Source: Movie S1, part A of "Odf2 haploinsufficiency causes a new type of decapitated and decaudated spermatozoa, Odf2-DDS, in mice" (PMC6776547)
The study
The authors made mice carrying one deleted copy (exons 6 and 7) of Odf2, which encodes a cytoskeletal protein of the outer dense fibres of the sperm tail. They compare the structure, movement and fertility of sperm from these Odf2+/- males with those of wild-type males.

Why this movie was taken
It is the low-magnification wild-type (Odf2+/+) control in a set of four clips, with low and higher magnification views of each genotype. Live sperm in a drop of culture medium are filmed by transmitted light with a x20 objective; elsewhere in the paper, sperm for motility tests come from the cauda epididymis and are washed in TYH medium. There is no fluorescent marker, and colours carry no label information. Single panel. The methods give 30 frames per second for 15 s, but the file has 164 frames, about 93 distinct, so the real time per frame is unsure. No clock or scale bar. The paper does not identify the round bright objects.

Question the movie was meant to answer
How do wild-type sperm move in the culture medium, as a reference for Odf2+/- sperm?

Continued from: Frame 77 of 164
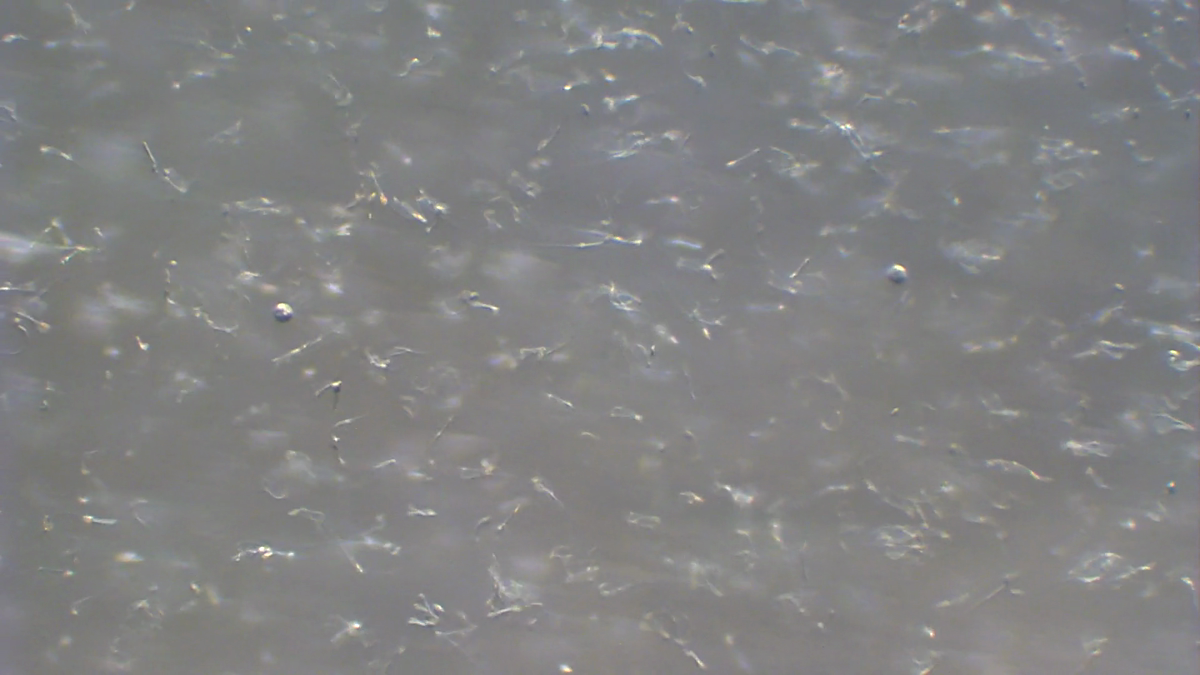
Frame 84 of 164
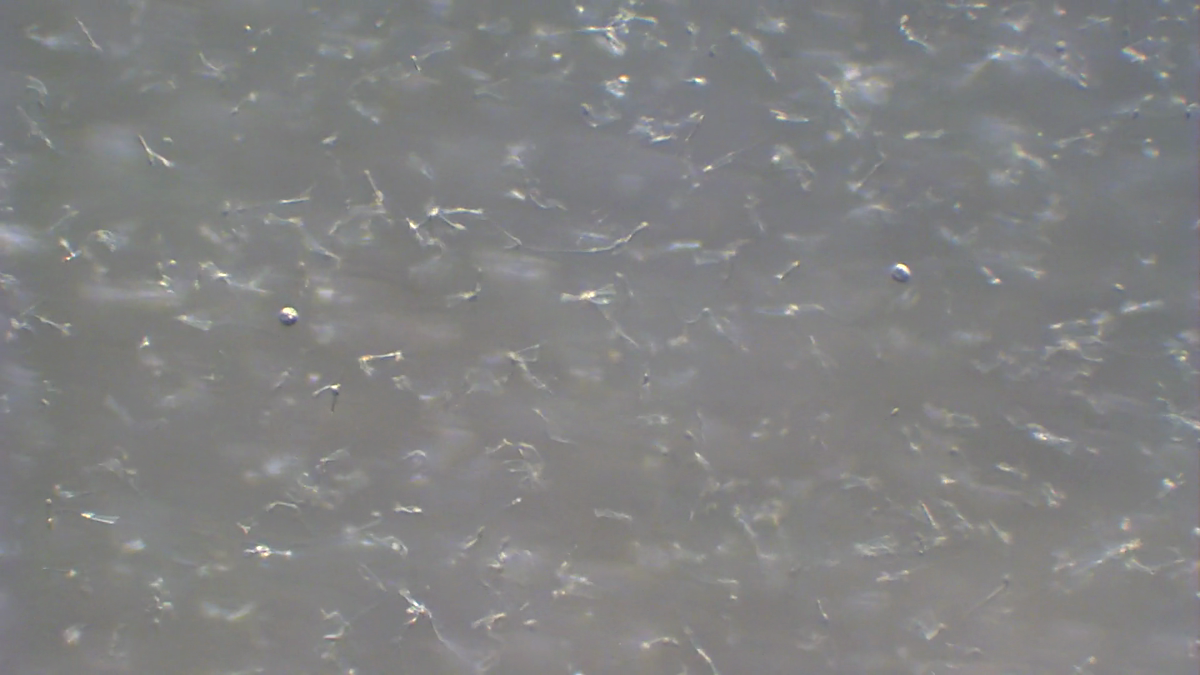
The wild-type sperm keep beating and swimming in mixed directions, and this interval shows how briefly some apparent groups last. The soft-focused fan just right of the right-hand sphere branches, blurs into a pale patch, then breaks into a few short separate profiles. Its members probably swam apart or changed depth, so my suggestion that they were stuck together now looks weaker.

The long sperm above the central tangle lifts its front end until the whole cell forms a shallow arc with the thin tail trailing behind. The kink seen earlier has given way to the opposite bend, which suggests a live, flexing flagellum, although flow or a passing cell could also bend it.

The bent sperm below the left-hand sphere keeps the same bend and side arm after the long profile beneath it has gone, so that profile was probably another cell. Its unchanging outline still favours a stiff cell over a beating one. The lower-left rod tilts slightly without bending. Both spheres now creep the same way while the bent sperm does not follow them sideways, so it may sit at another depth or be lightly held.

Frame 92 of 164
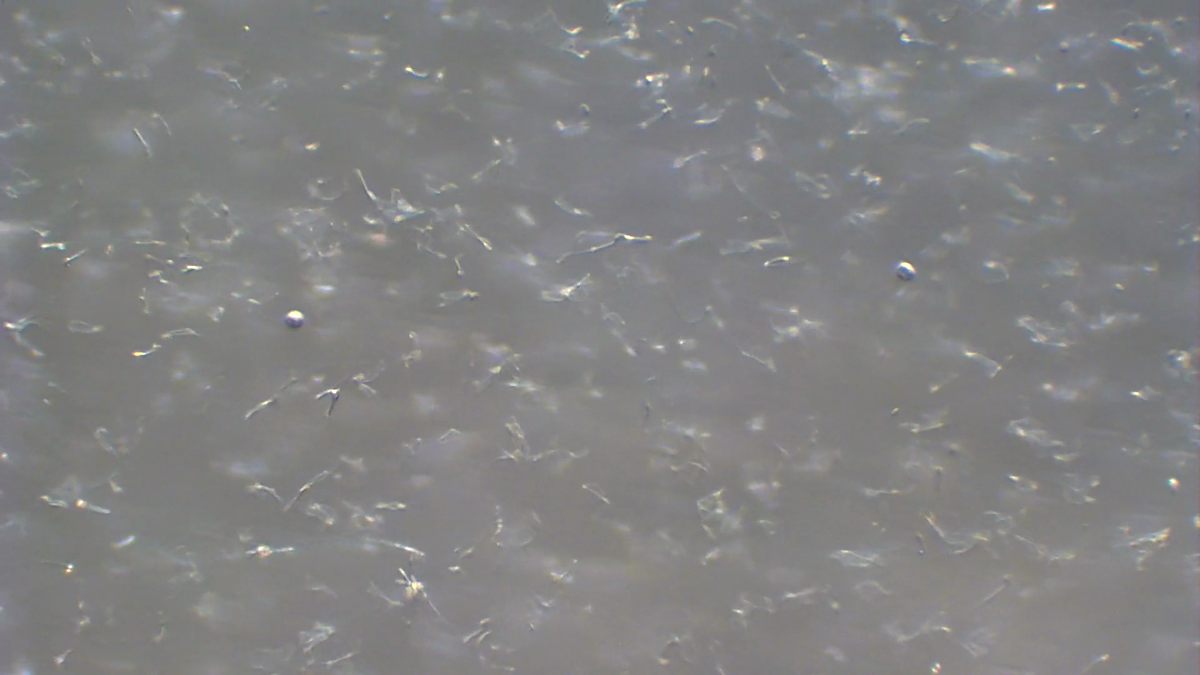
The wild-type sperm keep beating and swimming in mixed directions without slowing, and mobile cells keep joining and leaving a few that do not propel themselves. Above and to the right of the left-hand sphere, the straight sperm keeps its tilt while short profiles branch, line up and fan out at its lower end. It is probably held or immotile with active tails gathered at one end, though overlap in depth could look the same.

The long sperm above the central tangle lowers its raised front end and kinks again behind the head, while its tail still trails to the left. It is repeating the bend it showed before the arc formed. The simplest reading is one live cell flexing back and forth, far more gradually than its neighbours appear to beat; sparse sampling of a faster beat could also look slow.

Near the upper left edge, a V becomes a single unbent rod as one arm leaves, probably a crossing cell. The bent sperm below the left-hand sphere keeps its shape but slips further from the sphere by about a third of the sphere's width, so anchoring there looks doubtful. Both spheres creep the same way, in weak flow.

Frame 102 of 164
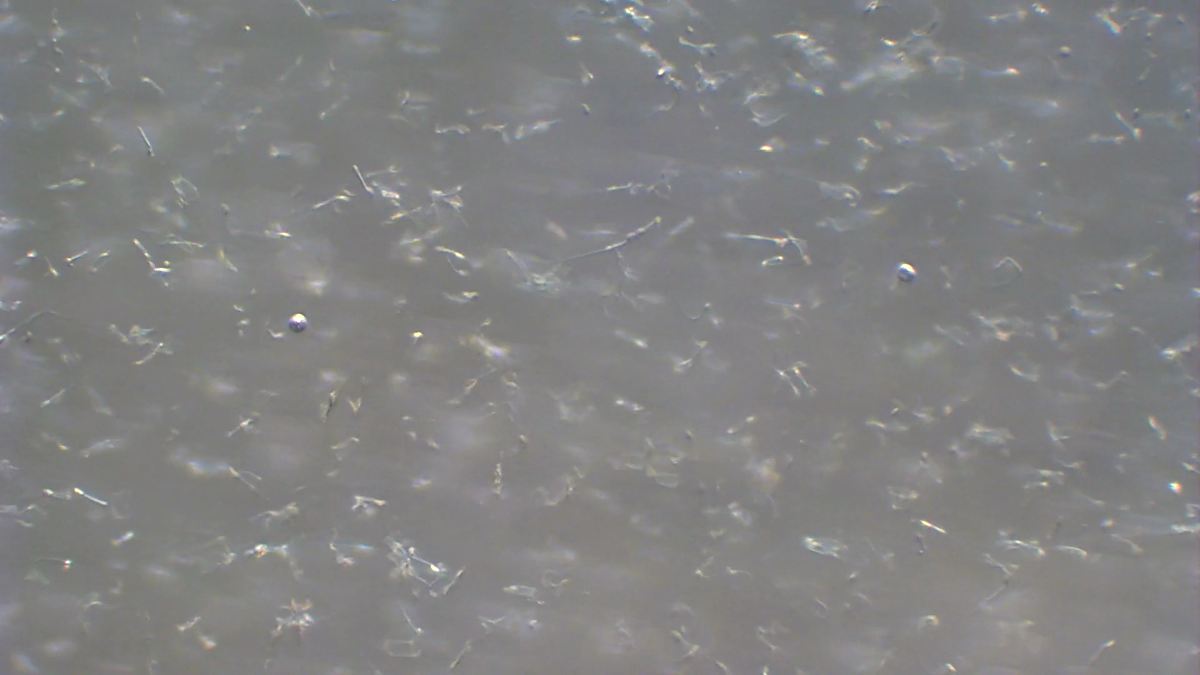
The wild-type sperm keep beating and swimming in mixed directions with no sign of slowing. The long sperm above the central tangle raises its front again and draws out into a long, nearly straight arc, with a short side branch that is probably a crossing cell. This second lift, after a second kink, makes a slow repeated flexing of one live flagellum more likely. Its head also edges forward along its own axis, so the cell seems to swim weakly rather than to be held.

The bent sperm below the left-hand sphere keeps its side arm out for most of the interval, then shows only a narrow profile over the last few frames. The arm may be folding in, or the whole stiff cell may be turning edge-on as it did earlier. A short neighbour beside it changes from branched to compact to V-shaped, probably a beating cell seen from changing angles.

At the lower left, the bright-centred tangle opens into a broader, looser group, while a star-shaped group appears below and to its left. This could reflect brief crowding or adhesion. The unbent rod near the upper left edge remains in place, probably immotile.

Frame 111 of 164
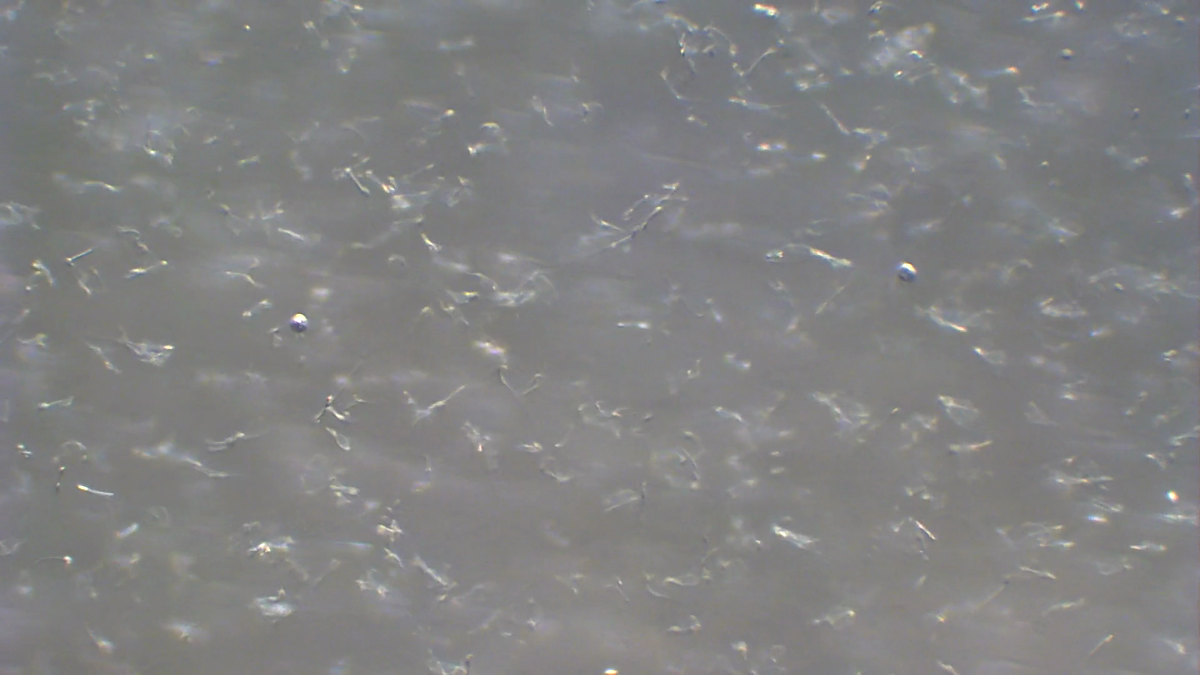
The wild-type sperm keep beating and swimming in mixed directions, with no sign of slowing, and the groups they form differ in how long they last. The lower-left tangle stretches into a long, oblique, partly doubled bundle, then breaks into short separate profiles. This favours motile sperm that were briefly aligned or overlapping over firm adhesion. The bright-centred cluster to its left keeps its place, and the star-shaped group below contracts to a compact patch without leaving, so adhesion or tethering remains plausible there.

Below the left-hand sphere, the bent sperm appears to open into an inverted V, then becomes a compact, branched profile. The V-shaped neighbour meets its upper bend just as the new arm appears, so that arm probably belongs to a second, motile cell.

Near the upper left edge, beating cells arrive across the unbent rod and crowd over it. The rod itself does not bend while it can still be made out, so it still looks immotile. The lower-left rod turns slightly toward the horizontal, still unbent, and has drifted without propulsion, consistent with passive transport.

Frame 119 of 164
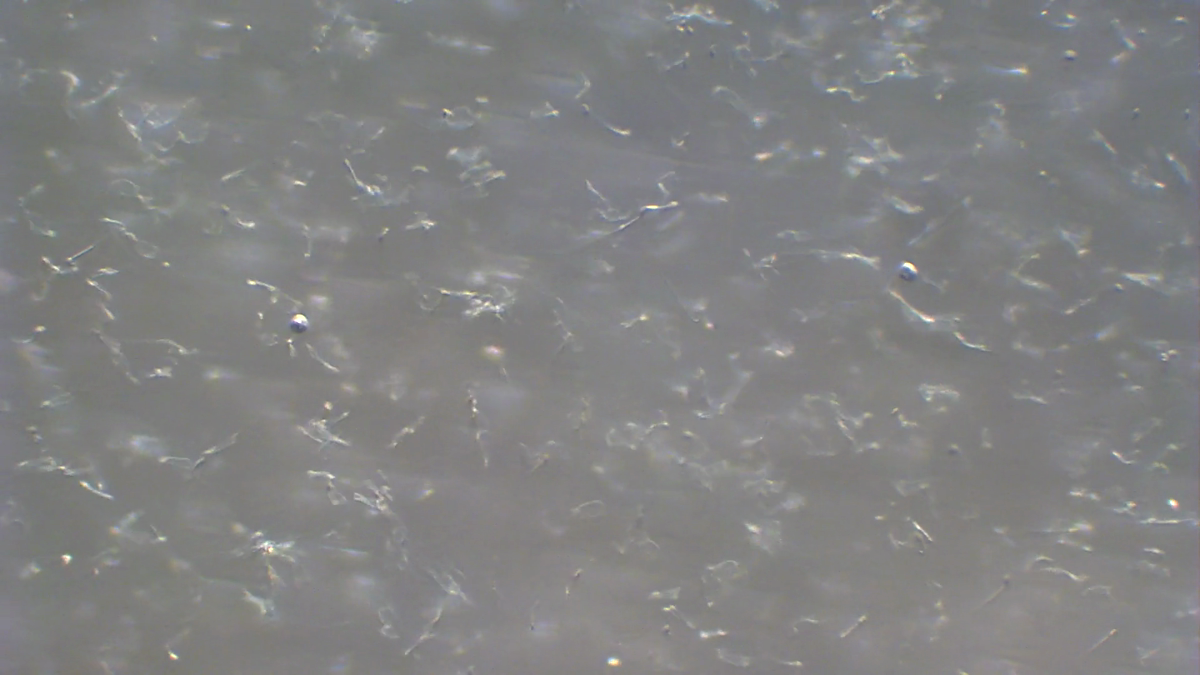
The wild-type sperm keep beating and swimming in mixed directions with no sign of slowing, and the bent sperm below the left-hand sphere is now caught up among active ones. Its bright upper tip stays recognisable while new arms come together at its lower end, open upward, then spread into a low, many-armed tangle. Several beating cells crossing, or sticking to, a bent cell that contributes little movement fit best.

The straight arm above and to the right of that sphere keeps its tilt while shapes at its foot change, probably active tails around a held or immotile cell. The oblique sperm nearer the middle, the same long cell as before, kinks behind its head once more, continuing its slow flexing while other cells cross its tail. The bright-centred cluster at the lower left also persists with shifting arms, so adhesion remains plausible there.

A long, wavy profile appears below the right-hand sphere in the last frame, either one sperm lying flat in focus or two in line. The lower-left rod tilts back slightly without bending, as passive rotation would allow.

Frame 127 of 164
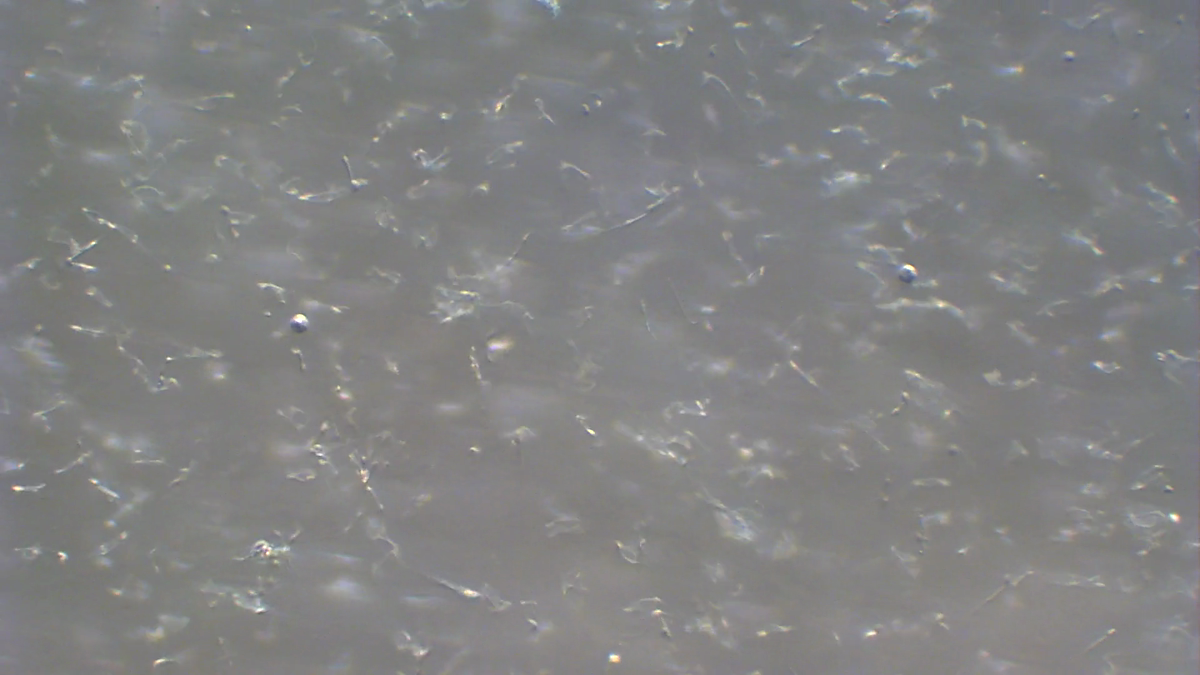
The wild-type sperm keep beating and swimming in mixed directions with no sign of slowing, and this interval separates slow or fixed cells from passing traffic. Above and to the right of the left-hand sphere, the straight arm keeps its tilt as its branched lower end dwindles to a small foot and a curved, tail-like thread then appears there, best explained as a held or immotile sperm visited by beating ones. The oblique long sperm near the middle straightens its kink and lifts its front again, so it is itself flexing.

The central tangle shifts from an armed knot to a lattice and then a pale, spread patch. It is now well to the left of where the knot formed, having moved across the field while its outline kept changing, so its members are probably motile sperm travelling together rather than held at one site. It has reached a small profile that was already there and may be stationary. The tangle below the left-hand sphere instead breaks into short profiles, favouring crossing cells.

Below the right-hand sphere, the long wavy profile breaks up within a few frames, more likely two aligned sperm than one.

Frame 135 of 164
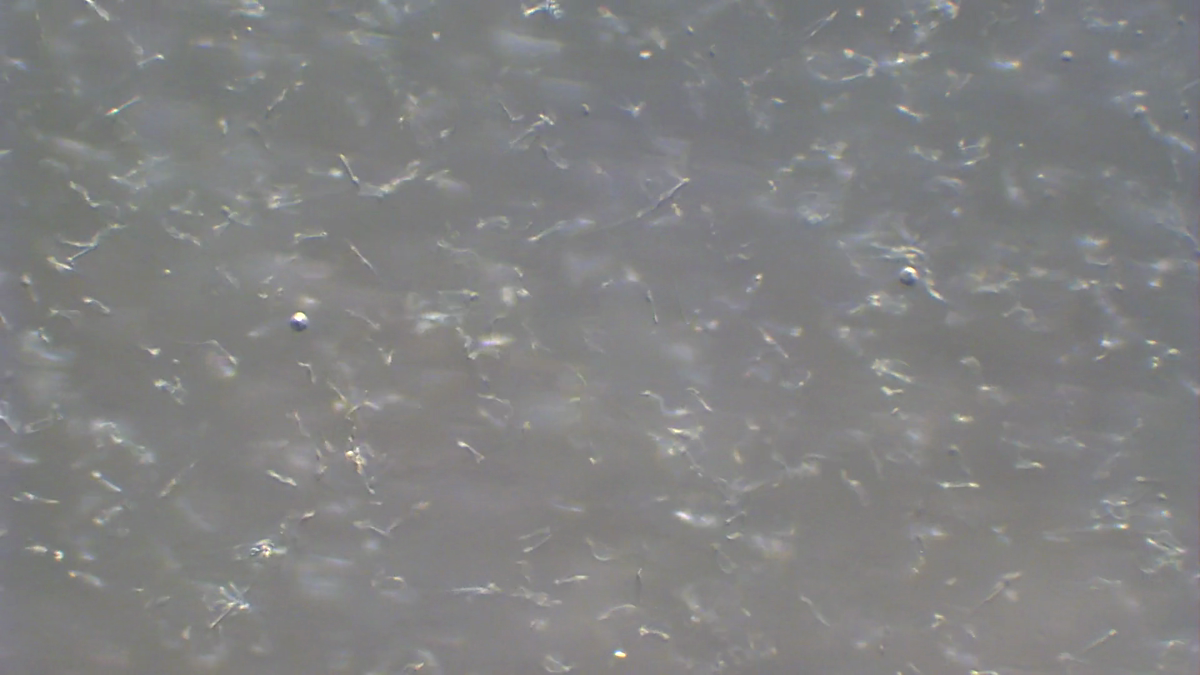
The wild-type sperm keep beating and swimming in mixed directions with no sign of slowing, and several now seem to spend their beat beside the right-hand sphere. On its upper left, slender profiles become a hairpin and nearly parallel strands, then spread over its top, with one reaching the lower right by the end. The sphere hardly moves, so these are probably flagella beating against or near a resting object. Neither attachment to it nor a change of partners can be excluded.

The straight arm above and to the right of the left-hand sphere keeps its place while a new, longer profile extends from its foot, again suggesting a held or immotile sperm met by an active one. The bright-centred cluster at the lower left also persists, and the group below it spreads into a fan.

The central tangle drifts a little further left and scatters into short profiles, leaving behind the small stationary one it had reached. Its members evidently stayed together only for a time. Below the left-hand sphere, a bright, branched site remains, so calling it only crossing cells was too firm.

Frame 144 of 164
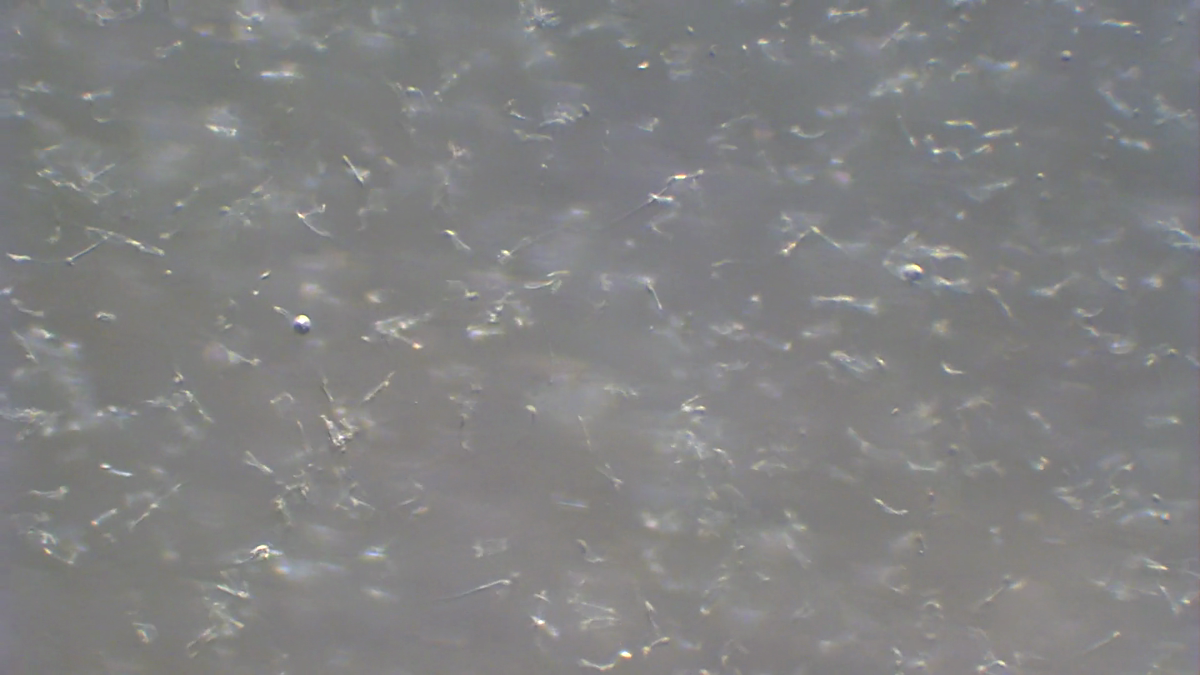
The wild-type sperm keep beating and swimming in mixed directions with no sign of slowing, and a few held cells again stand out because everything around them changes. A thin, straight profile above and to the left of the left-hand sphere keeps its lower end and angle throughout, while changing profiles meet its upper end, finally forming a wide inverted V. It is probably an immotile or surface-held sperm crossed by beating ones, as is the straight arm above and to the right of that sphere, whose companions at the foot smear and leave.

Below the sphere, the bright site tightens into a compact knot, then spreads two arms upward from the same base. That persistence favours several tails beating around a shared contact, though new arrivals could give the same shape.

A short, curved profile reaches the left-hand sphere's upper side and remains there to the end, perhaps briefly held. Around the right-hand sphere, the strands give way to paler, looped profiles, so lasting attachment remains unproven.

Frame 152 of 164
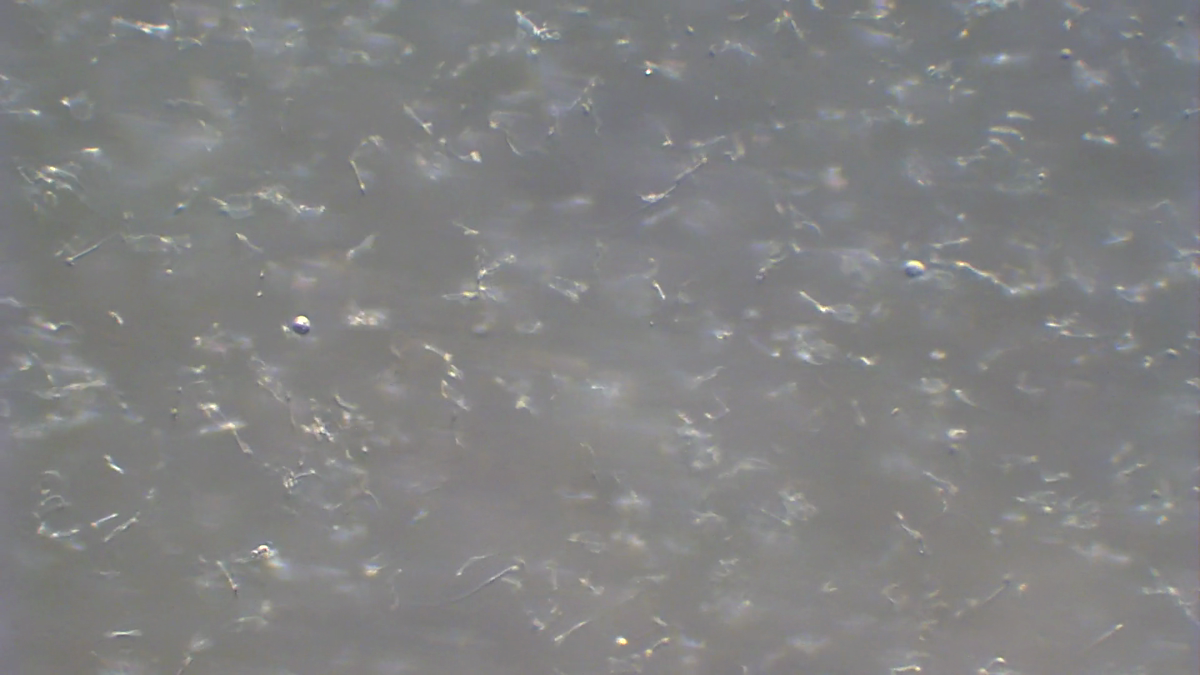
The wild-type sperm keep beating and swimming in mixed directions with no sign of slowing, and brief contacts continue to form and dissolve. The short, curved profile at the left-hand sphere's upper side shrinks and is gone within a few frames, so it was probably a passing cell rather than an attached one. Just right of that sphere, a zigzag group opens into a branched fan, then contracts to a compact patch, as beating tails that bunch or tilt out of focus would do.

The straight arm above and to the right of the sphere keeps its place, but a curved, tail-like thread now arches from its upper end. This could be another sperm crossing it or the arm's own flexing tail, so calling that cell immotile needs caution.

Below the sphere, the knot re-forms, raises arms, then loosens into a broad tangle at the same site, consistent with several partly held cells. Beside the right-hand sphere, the pale loops have gone and a long, wavy profile extends away from it, again favouring turnover over lasting attachment.

